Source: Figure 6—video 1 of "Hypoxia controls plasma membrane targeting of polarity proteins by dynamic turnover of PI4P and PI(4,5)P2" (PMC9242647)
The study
The authors change oxygen supply to living Drosophila ovaries, and ATP supply in cultured human cells, and film fluorescent sensors for the membrane lipids PI4P and PIP2. They also test which lipid kinases and partner proteins matter.

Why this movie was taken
TTC7 (yeast YPP1) helps link the PI4P-making kinase PI4KIIIα to the plasma membrane protein Rbo/EFR3. A dissected ovary was imaged live by confocal microscopy in a gas-flushed chamber, under hypoxia (0.5% O2) and then reoxygenation with air. The follicle epithelium is mosaic: ttc7-RNAi cells are marked by RFP (magenta); unmarked cells are wild type. All cells express P4M×2::GFP (green), which binds PI4P, a lipid of the plasma membrane and of intracellular compartments such as endosomes and Golgi. Left: merge; right: green alone, same field. The clock, apparently hr:min:sec, runs from 00:00:00 to 01:14:00. The moment of gas switching is not labelled in the frames supplied, and no scale bar is seen.

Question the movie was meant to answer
Does knocking down ttc7 alter where the PI4P sensor is found, and how it behaves over time, during hypoxia and reoxygenation, compared with neighbouring wild-type cells?

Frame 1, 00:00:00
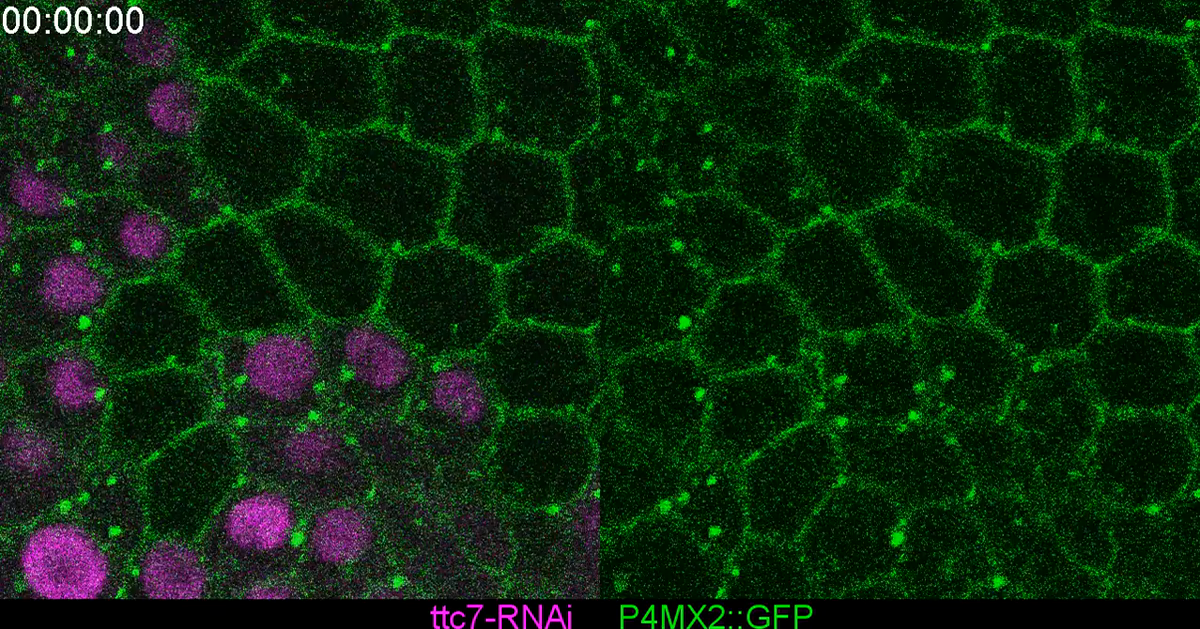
The follicle epithelium is a single sheet of polygonal cells surrounding the germline, viewed here en face. Each cell normally keeps a PI4P pool at its plasma membrane, where EFR3/Rbo and TTC7 help position PI4KIIIα to phosphorylate phosphatidylinositol; in other cells EFR3 recruits the kinase complex partly by binding TTC7 (PMC11661448). Phosphatases and conversion to PIP2 consume that PI4P, so the pool depends on continued synthesis and therefore ATP. Hypoxia should stress this supply and reoxygenation should test its recovery, while the mosaic lets ttc7-depleted and wild-type cells share the same oxygen history.

At time zero, wild-type cells hold PI4P mainly at the cell surface: P4M×2::GFP traces their shared borders almost continuously, over a dark interior with few puncta. In the RFP-marked ttc7-RNAi cells, mutual borders carry only about half that contrast, the cytoplasm holds more diffuse sensor, and bright puncta lie around the nuclei, probably on Golgi or endosomes. Knockdown thus appears to lower plasma membrane PI4P, leaving sensor free in the cytosol or bound to internal PI4P; the puncta alone do not prove that internal PI4P has risen. Borders between genotypes are ambiguous, since the wild-type membrane may supply their signal.

The knockdown cells form two lobes, an upper one and a second one, joined below a short strip of wild-type cells. Most concentrate RFP in their nuclei, but the cells deepest in the second lobe do not, so these may already differ in energy state or lie at another depth. The strong wild-type borders suggest that hypoxia has not yet depleted this pool.

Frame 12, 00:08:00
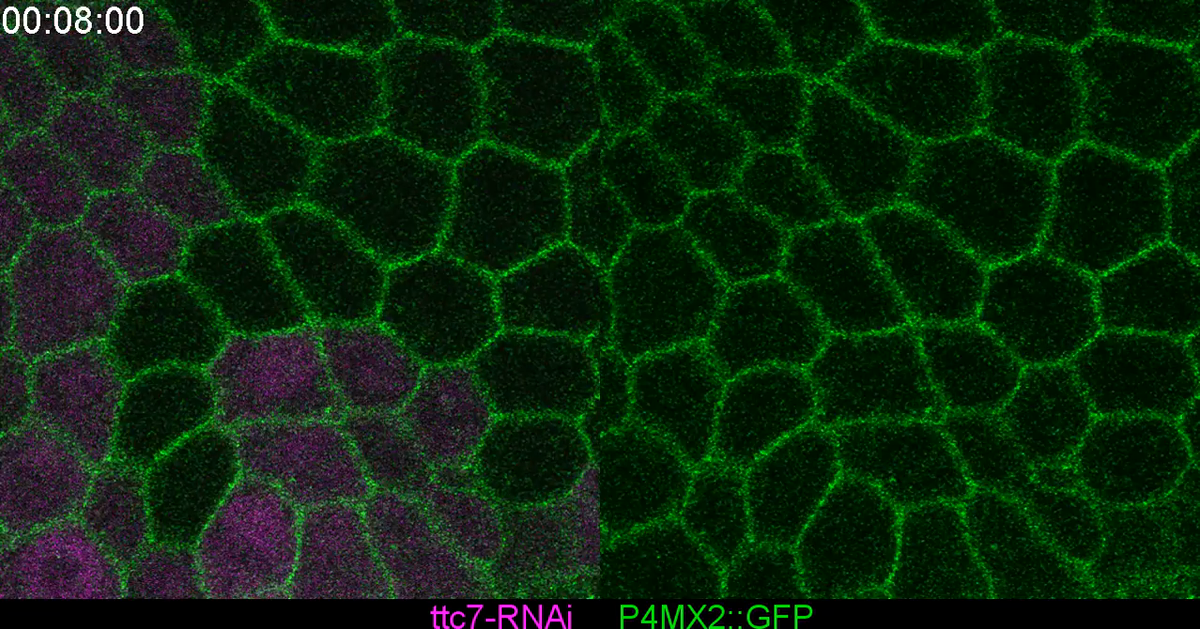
The ttc7-RNAi cells shift their sensor from internal compartments to the plasma membrane, which suggests that hypoxia is already acting. Their puncta persist at 2 min, thin from 3 min and are nearly gone by 7–8 min, while their mutual borders become traceable and then almost continuous, rising to nearly twice their starting contrast. Wild-type cells lose their few puncta too, and their borders strengthen by about a fifth, so the shift is not peculiar to knockdown; knockdown cells simply had more internal sensor to give up.

Falling ATP probably lets phosphatases outpace PI4P synthesis on Golgi or endosomes first, freeing sensor to bind surface PI4P. PIP2 dephosphorylation could also be adding PI4P there. Sensor redistribution alone cannot separate these.

RFP also spreads from nuclei into cytoplasm while nuclear positions hold. The nuclear contrast is already falling by 2 min and almost flat by 8 min, consistent with failing energy-dependent nuclear import. A focal shift could mimic part of this and hide puncta, but the gradual change and stable outlines make it less likely to explain everything. The deepest region of the second clone, which lacked nuclear RFP from the start, is already the most diffuse.

The faint borders at time zero therefore did not mean that knockdown cells cannot hold surface PI4P; competition from internal sites may have contributed.

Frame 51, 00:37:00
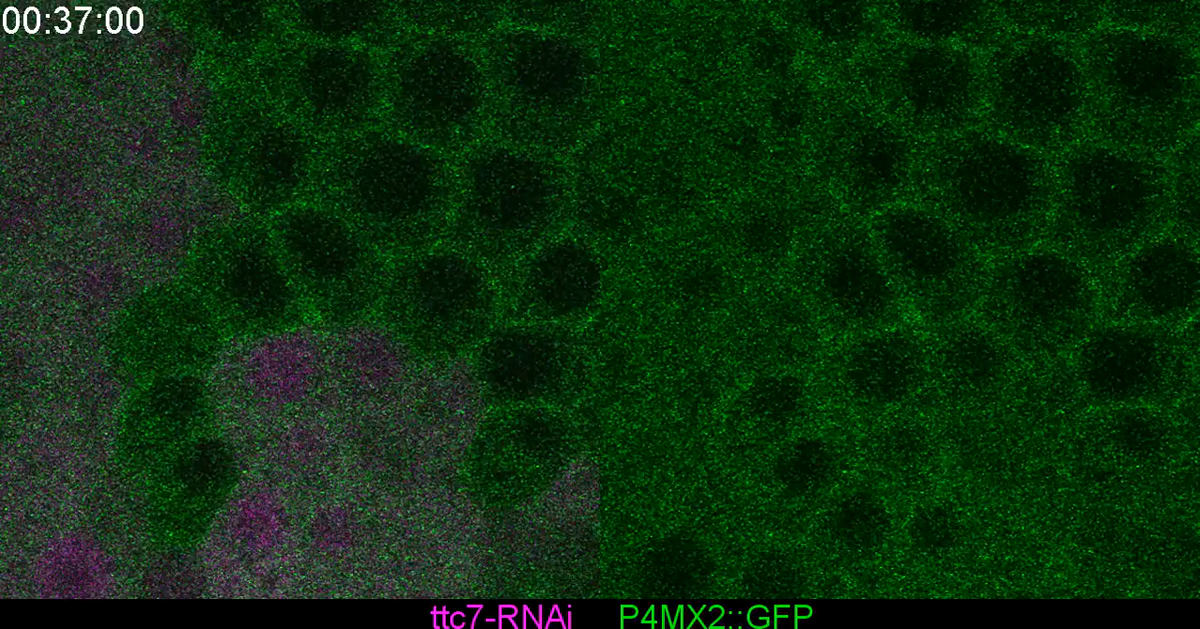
Both genotypes now lose plasma membrane PI4P, but the ttc7-RNAi cells lose it about 13 min earlier. Their mutual borders thin by 13 min, fall to half their peak contrast at about 16 min and are mostly gone by 22 min, while wild-type borders are still sharp and only slightly weaker. Wild-type borders weaken clearly from about 22 min, fall to half at about 29 min, not all together (24–32 min), and keep only faint traces by 37 min. Released P4M×2::GFP fills the cytosol around dark nuclei, which argues for detachment rather than bleaching.

Probably ATP falls below what PI4KIIIα needs while phosphatases keep working. Without TTC7, the kinase is presumably poorly anchored, so the surface pool is smaller or less well replenished. The movie cannot separate reduced synthesis from faster consumption.

Clone-edge borders outlasted borders within the clone, halving at about 20–24 min, which supports a wild-type contribution to their signal. RFP nuclei stand out partly because GFP is excluded there, so this need not mean restored nuclear import. No recovery is visible yet.

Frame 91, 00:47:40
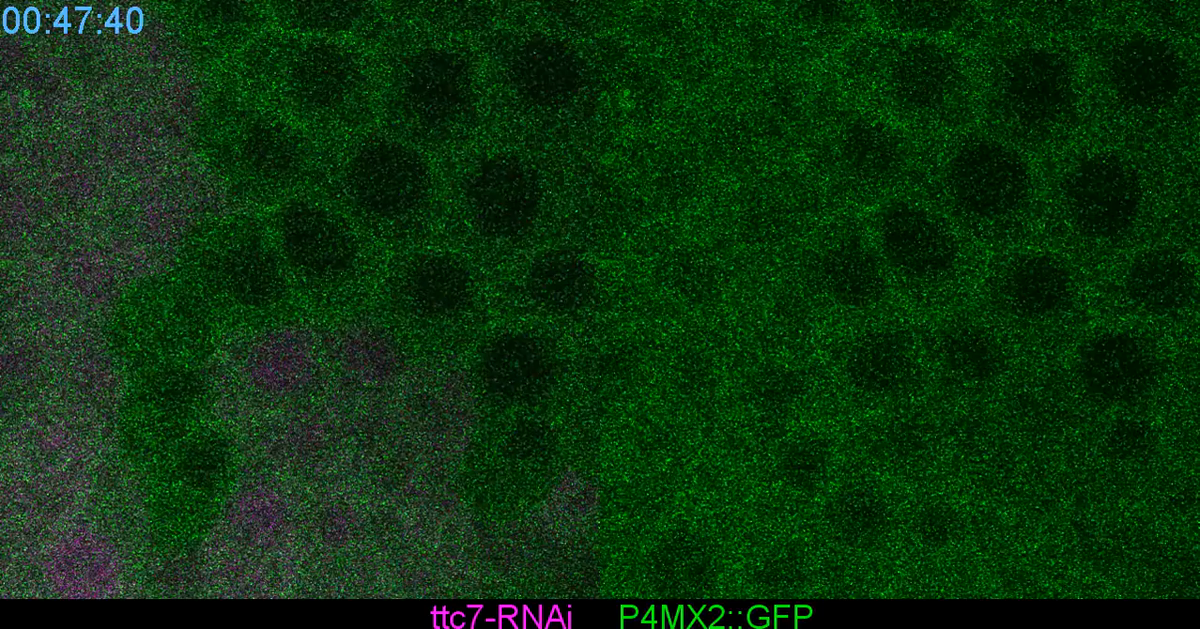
The follicle cells have probably just been reoxygenated, but neither genotype has visibly rebuilt its surface PI4P. The clock changes style at 44:00, when imaging also switches from one frame a minute to one every 10 seconds; together these suggest the return of air, though no label confirms it.

Wild-type cells first lose most of their remaining border traces by about 42–44 min, and afterward P4M×2::GFP stays mostly cytosolic around dark nuclei. The ttc7-RNAi cells remain diffuse, so the two genotypes now look alike in sensor distribution. The first exception is in the upper clone: a small bright cluster rises above the noise by about 47:00 and stays through 47:40, possibly an early internal PI4P site.

The lag is plausible: mitochondria must first restore ATP, then the kinases must make enough PI4P to outpace phosphatases and recapture sensor.

In the second clone RFP dims after 44 min in nuclei and cytoplasm alike, perhaps through bleaching under denser imaging or slight focal drift; this does not report PI4P or renewed nuclear export.

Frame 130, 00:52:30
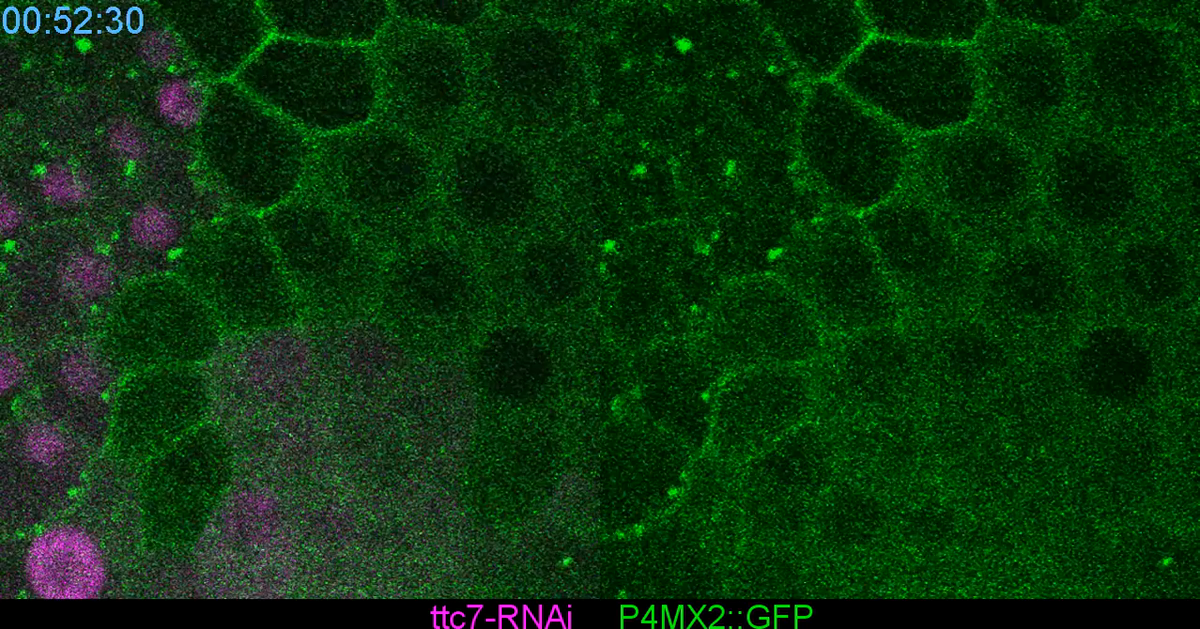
Reoxygenation now visibly restores PI4P, and the two genotypes rebuild it in different places. A wild-type cell beside the upper clone regains a faint border by about 48:20; it and a wild-type neighbour have sharp outlines and emptier cytosol soon after 49:20, as membrane PI4P recaptures P4M×2::GFP.

The adjoining ttc7-RNAi cells recover at nearly the same time, in two steps. Between about 49:40 and 51:20 faint mutual borders become traceable across the upper clone together with small puncta. By 52:00–52:30 puncta are widespread and bright, nearly as many as at time zero, and several of those border traces have faded. This is roughly the hypoxic sequence in reverse, as expected if surface PI4P binds sensor first and reviving internal sites then compete for it. The early cluster flares from 48:40 to about 50 min and is gone by 52:30, so it was not a lasting site.

These knockdown cells gather RFP back into their nuclei from about 51:30, consistent with resumed energy-dependent import. Their weak surface recovery is therefore probably not simple lack of ATP: Golgi or endosomal kinases can work, while PI4KIIIα without TTC7 presumably serves the plasma membrane poorly.

Recovery spreads cell by cell, perhaps following local oxygen supply. The upper-clone cells are ahead of many wild-type cells farther away, and the second knockdown clone remains diffuse, so genotypes should be compared locally.

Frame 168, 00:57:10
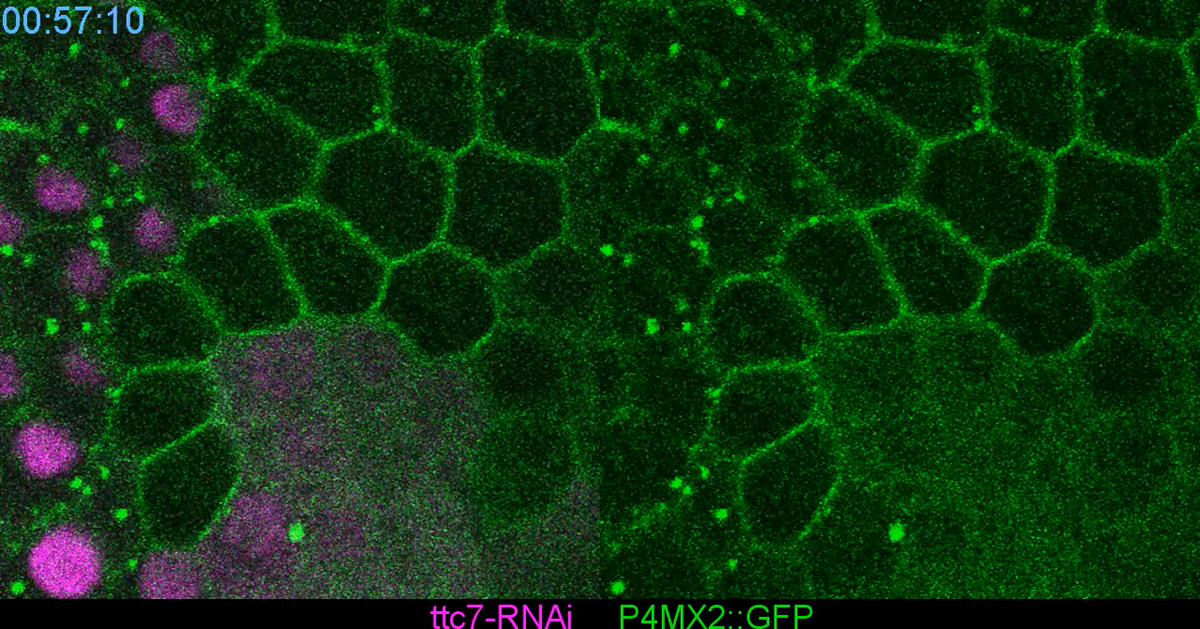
Wild-type cells rebuild plasma membrane PI4P one after another, from the upper clone outward. The strip between the clones sharpens by 53–54 min, and cells farther away follow at about 55–56 min. Most take only a minute or two to go from diffuse sensor to a sharp outline around a dark interior, as if kinase output overtakes phosphatase activity once local ATP passes a threshold.

The upper-clone ttc7-RNAi cells keep bright puncta and gain only faint mutual borders, although RFP remains gathered in their nuclei. By 57 min both their puncta and the faintness of their borders are close to what they were at time zero. They have thus largely returned to their own starting pattern, which fits a standing targeting defect better than a simple delay. Wild-type membranes facing either clone look weaker than wild-type–wild-type borders, as expected if one membrane supplies most of the PI4P.

The second clone stays largely diffuse, with RFP still in its cytoplasm, but one punctum emerges by about 55 min and persists, probably its first internal PI4P. Nearby wild-type cells beyond it also lag, so oxygen or ATP timing still contributes there.

At about 56:00 knockdown nuclei at the sheet's lower edge are briefly distorted and recover within 10 seconds. No such movement was seen earlier, during hypoxia or the first minutes of reoxygenation, so it may mark returning muscle-sheath contraction.

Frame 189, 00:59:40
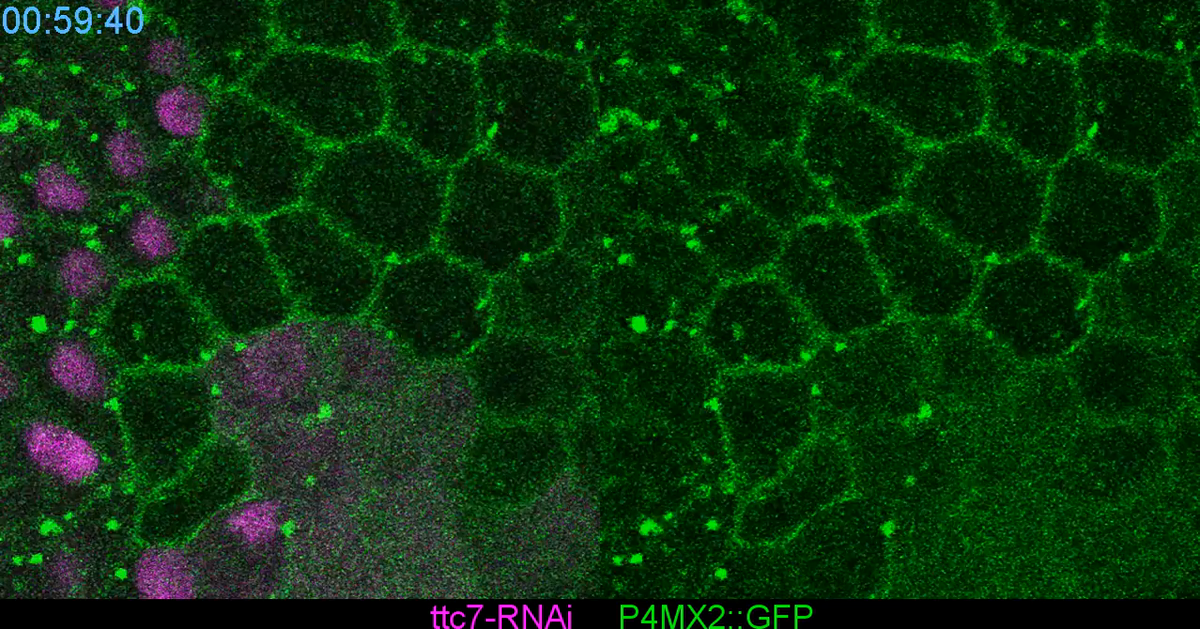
The second ttc7-RNAi clone now begins to recover as the first did, rebuilding internal PI4P with at most faint traces of its mutual borders. A new punctum appears beside a nucleus there by about 58:30 and persists, with smaller ones nearby and along the clone's edge. In the cell with the earlier punctum, RFP gathers into the nucleus while the cytoplasm clears, consistent with returning ATP. Cells deeper in the clone remain diffuse, so recovery is advancing inward from its edge.

Beyond the second clone, the late wild-type cells start to regain their surface too: faint outlines emerge from about 58:10 and are clearer by 59:00. They therefore begin at about the same time as the nearest second-clone cells, which argues that position sets when a cell recovers, while genotype sets where its PI4P reappears.

Wild-type cells are regaining internal PI4P as well: puncta appear near several borders, and one persists inside a cell between the clones from about 58:00. Their surface pool thus became visible first, while knockdown cells mainly show internal sites.

The sheet is tilted briefly at 57:40, and between 59:30 and 59:40 nuclei and a wild-type cell abruptly change shape. The tissue probably moved, perhaps through muscle-sheath contraction, so the softer wild-type borders need not mean PI4P loss.

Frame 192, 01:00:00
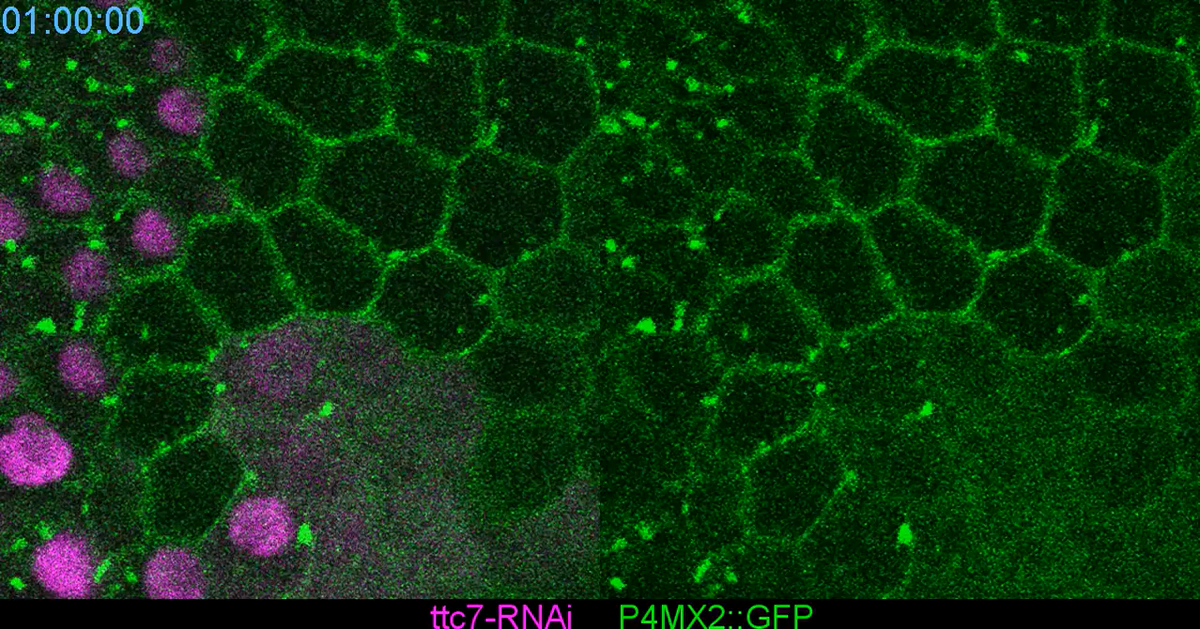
The epithelium springs back from its brief deformation while the PI4P pattern stays essentially unchanged. By 59:50 the flattened wild-type cell between the clones is a full polygon again, and neighbouring ttc7-RNAi nuclei are round. Such rapid, local and reversible movement fits a muscle-sheath twitch: fly ovarioles lie in a contractile muscle sheath that is spontaneously active even when isolated (PMC1526757). The frames do not show the muscle, and line-by-line scanning during motion could have exaggerated the squeeze. The cell's restored outline and dark interior confirm that its surface PI4P was not lost. The brighter RFP in nearby nuclei probably reflects a slightly different focal plane rather than a sudden burst of import.

The genotype difference survives the movement. Upper-clone knockdown cells keep their puncta and weak mutual borders. In the second clone, the larger puncta persist, including the one beside the RFP-filled nucleus, while a small one disappears, perhaps out of focus. Its deeper cells still hold diffuse sensor. The wild-type cells beyond it keep the faint outlines they have begun to form over a still bright interior, without visible advance in these 20 seconds.

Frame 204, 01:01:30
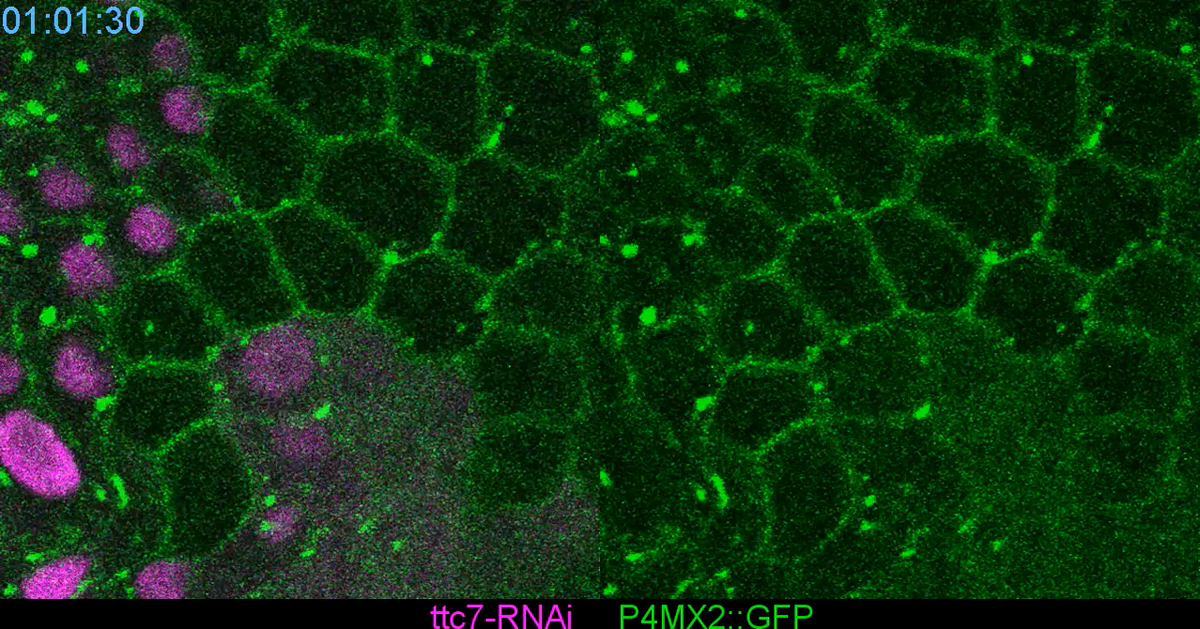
The wild-type cells beyond the second clone continue to rebuild surface PI4P. Their outlines are traceable around most of each cell by 01:00:20–01:01:20, but their cytoplasm has not yet cleared, so membrane PI4P has probably recaptured only part of the P4M×2::GFP. Their lag therefore reflected timing rather than lost capacity.

In the second ttc7-RNAi clone, the two cells nearest its recovered wild-type neighbours gather more RFP into their nuclei, consistent with ATP returning inward from that edge. A punctum persists between them and a faint line appears along their shared border, so some surface PI4P is returning, but far less than in wild-type cells. Cells deeper in the clone remain diffuse.

The tissue shifts slightly at 01:00:10 and twitches again at 01:01:00, relaxes by 01:01:20, then deforms once more at 01:01:30, repetition that fits muscle-sheath contractions. The last movement coincides with a shrunken nuclear profile and scattered new puncta in the second clone, so these probably reflect a shifted focal plane rather than sudden PI4P synthesis.

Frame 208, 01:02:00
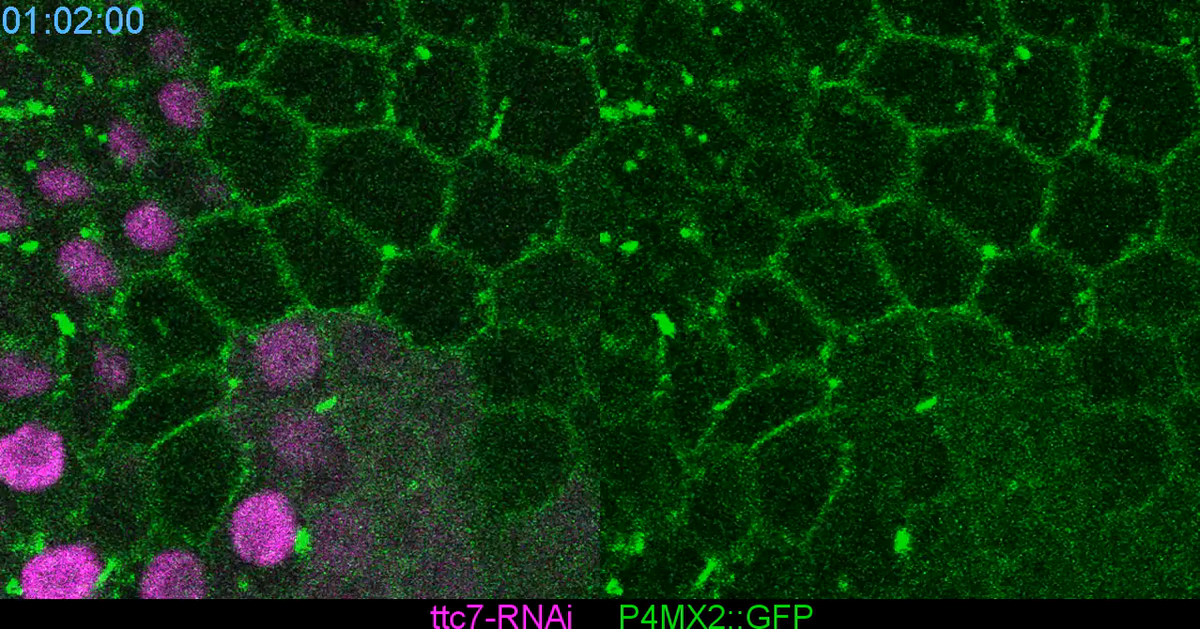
The epithelium relaxes by 01:01:40 and is squeezed again at 01:02:00, while PI4P recovery advances only slightly. On relaxation, the shrunken nucleus in the second ttc7-RNAi clone returns to a large, RFP-filled disc with one prominent punctum beside it, and the scattered puncta largely vanish. This supports a shifted focal plane, not a burst of PI4P synthesis. The new squeeze flattens a wild-type cell between the clones into a lens, yet its membrane still holds P4M×2::GFP and its interior stays dark, so its surface PI4P survives.

Beyond the second clone, the late wild-type cells keep their faint outlines, with sensor still partly in the cytosol, consistent with kinase activity only partly restored. Within the clone, a faint nuclear RFP profile appears beside the bright nucleus and persists from 01:01:40, perhaps marking the next cell to resume import, though focus could contribute. Deeper knockdown cells remain diffuse, without clear mutual borders. Restored surface PI4P thus remains much clearer in wild-type cells.

